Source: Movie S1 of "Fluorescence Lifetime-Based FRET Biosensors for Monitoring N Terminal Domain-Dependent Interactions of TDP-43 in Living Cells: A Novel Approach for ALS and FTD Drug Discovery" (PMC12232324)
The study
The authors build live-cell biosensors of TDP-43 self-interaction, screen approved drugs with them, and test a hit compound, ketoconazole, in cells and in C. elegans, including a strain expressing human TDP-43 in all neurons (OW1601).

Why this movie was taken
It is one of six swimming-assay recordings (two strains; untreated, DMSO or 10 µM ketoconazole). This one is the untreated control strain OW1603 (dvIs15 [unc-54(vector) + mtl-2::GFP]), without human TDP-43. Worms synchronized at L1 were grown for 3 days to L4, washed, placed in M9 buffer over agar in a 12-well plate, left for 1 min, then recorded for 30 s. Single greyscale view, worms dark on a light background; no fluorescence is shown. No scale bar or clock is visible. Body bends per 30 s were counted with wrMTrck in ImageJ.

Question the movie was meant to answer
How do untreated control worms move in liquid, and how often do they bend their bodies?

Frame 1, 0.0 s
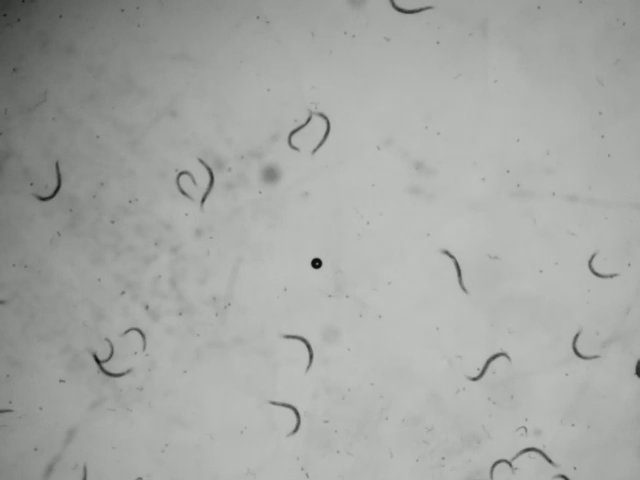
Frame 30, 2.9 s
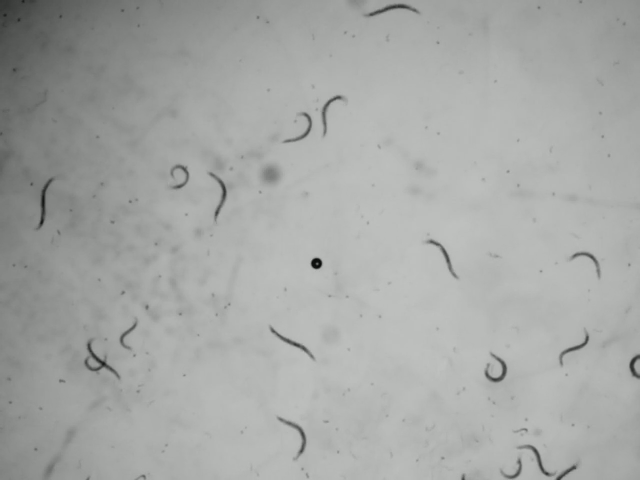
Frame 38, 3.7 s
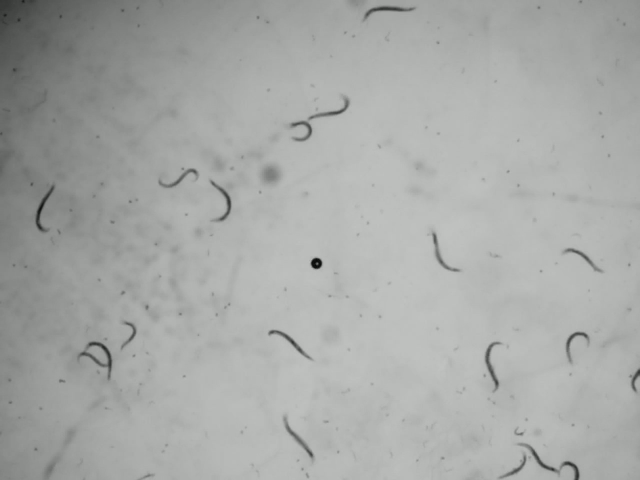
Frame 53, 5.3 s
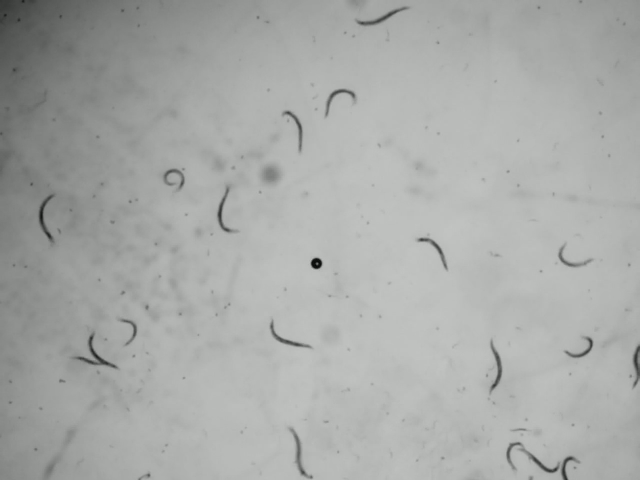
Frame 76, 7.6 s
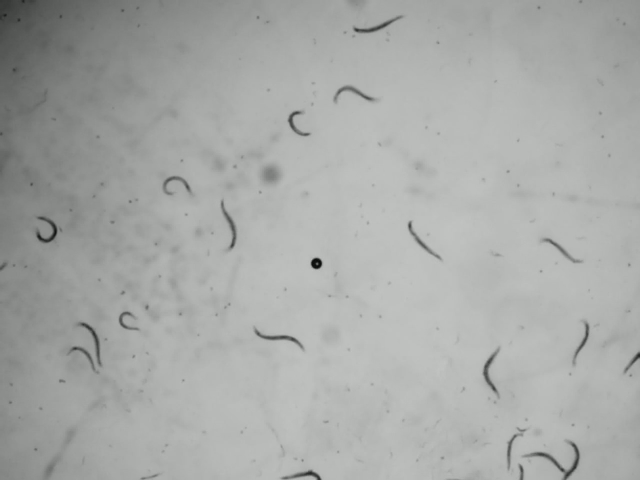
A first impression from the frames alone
One animal switches from coiling in place, to fast regular travelling, and back to coiling in place. Seen in frames: position continuity indicates that the curler of the early notes and the later upper-left swimmer are the same worm, which the notes never joined. It rings repeatedly and stays nearly in place until about 10.7 s, then swims without rings (notes: about 0.85-1 s per cycle) and moves roughly two body lengths toward the left edge until about 24 s, then near-rings and rings return (24.3, 26.5, 28.3 s) and travel almost stops. Inference: rhythm, bend depth and travel change together, as if the circuit held two motor states, loosely like dwelling and roaming. A 30 s average would mix them into one intermediate bend count. Unlike the coils of its neighbours, its repeated alternating rings do not lead to travel in a new direction until the bout ends.

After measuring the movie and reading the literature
Coiling worm probably swims backward, then turns forward
In one control worm, about nine seconds of apparent coiling in place are slow, very deep bends that run from one end of the body to the other, probably tail to head; after one long tight coil the bends run the opposite way and the worm swims off with a rhythm almost three times faster.

Limits first: this is one animal and one clear switch. I found it again in 0 of about 11 other control worms with readable wave direction. The head was not seen directly, and direction was not tested in the TDP-43 strain.

The first reader joined an early "curler" to a later "upper-left swimmer" and proposed two motor states. The join is right: the track is continuous and touches no neighbour.

The first transition is real. Until about frame 107 successive bends close or nearly close into rings, with a 2.4 s cycle and little net travel. The last ring stays shut for over a second. The worm then uncoils and soon swims with a cycle of 0.81-0.91 s, without rings, at about 0.15 body length per second.

The described return is not the same state. After frame 120 no ring closes; bends deepen and slow little by little, and speed falls gradually.

Stills could not show the most informative feature. Midlines fitted to the worm show curvature running one way along the body in the coiling bout and the other way afterwards; along-body motion reverses too. A head-tail label swap is the obvious artefact. The darkness profile before the coil matches that afterwards at 0.97, its mirror image at 0.32, and the handedness of the ring fixes which end emerges. Against this, the fit flagged possible swaps at two earlier rings, failed in the earliest frames and needed refitting. The head end also points left both before and after the coil.

If the end that leads in travel is the head, as comparison with neighbours suggests, the first bout is backward swimming with deep bends, followed by a coil and forward swimming. That is inference. The cause is untested. Direction need not explain the slowness: in many controls that do not flip, deeper bends also go with slower travel, although one ring-forming worm swims fast. Rings alone therefore do not reveal reversal.

The source paper reports only bends per 30 s. Reverse swimming and curling are established swimming measures, and reversal, coil and wave switch are established on agar. What remains is an unusual combination in one worm, and a modest practical point: within this worm a 30 s bend count would average cycle times that differ almost threefold.

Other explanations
1. Two motor states like dwelling and roaming, with return (first reader). For: rhythm, bend depth and travel change together and entry to travel is abrupt; across most longer control tracks deep-bend windows are slower. Against: the last seconds have forward waves, no closed rings and gradual change, the reader's own refuting condition. Recurrence cannot be tested in 30 s; no two-state model was fitted because one switch cannot support it. About 0.1.
2. Head-tail label swap inside a ring, wave always one way. For: ends are hidden in rings; swaps flagged at frames 32 and 67; one of two early refits did swap near the ring at 33. Against: profile 0.97 against 0.32, ring handedness, along-body motion. Main track 10 shows profile and lag changing sign together, as a swap should; in the focal worm the profile stays put. About 0.12.
3. Labels right but the travel is tail first, so the early bout is forward. Against: 10 s of fast sustained swimming and the profile match; the head was not seen. About 0.08.
4. Identity swap between worms: excluded by the isolated track. Under 0.02.
5. Contact with agar, debris or a neighbour, as trigger or contributor. A neighbour is close at frames 1-20. Untested. About 0.1 as a contributor.

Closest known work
Nearest, passages opened: PMC4102393 (CeleST). Same: swimming C. elegans reverse for brief periods with the tail starting the wave, seen as a change of slant in the curvature map; swimmers can stop and curl into an O or 6; individuals differ. Differs: reverse swimming and curling are separate percentages in the passages read. Left as new: only the combination in one animal, serial near-rings through a reversal of about 9 s, ended by a coil.
PMC5030097 (passages opened). Same: reversal, deep coil at which the wave switches direction, then forward motion. Differs: crawling on agar; deep coil belongs to the turn.
PMC10163325 (passages opened). Same: coiling in liquid. Differs: TDP-43 strain, no wave direction in the passages read.
PMC7478975, PMC2834598 (search result only): swimming alternates with rest. Differs: this worm keeps bending.
PMC3614513 (search result only): touch-evoked backing then turn.
Srivastava et al. 2009 on turning of swimming worms was seen only as a citation, not found in the search, and could contain this.

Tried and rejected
Return to the same coiling state: rejected. Worm identity swap and duplicated frames: not found.
Rings as a sign of reversal: rejected. Other2 track 7 has near-rings in most windows while moving, by its profile, head first (lag correlations vary, 0.2-0.9); other2 track 4 bends deeply while mostly moving toward its wave-leading end.
Deep bends always mean slow: also not general; other2 track 7 reaches about 0.14-0.15 body length/s with 7 ring episodes.
Main track 12, a slow deep bender, keeps one wave direction after its first, poorly fitted window (which had lag -6 and motion -0.3); its profile is too weak to name its head, so it could be swimming backward throughout.
Main track 7, main track 4 and other3 track 3 gave aliased or poor lags. Main track 3 did not finish. Checks returned no results and were rerun in shorter form.
The comparison is therefore small and its negative result is weak.

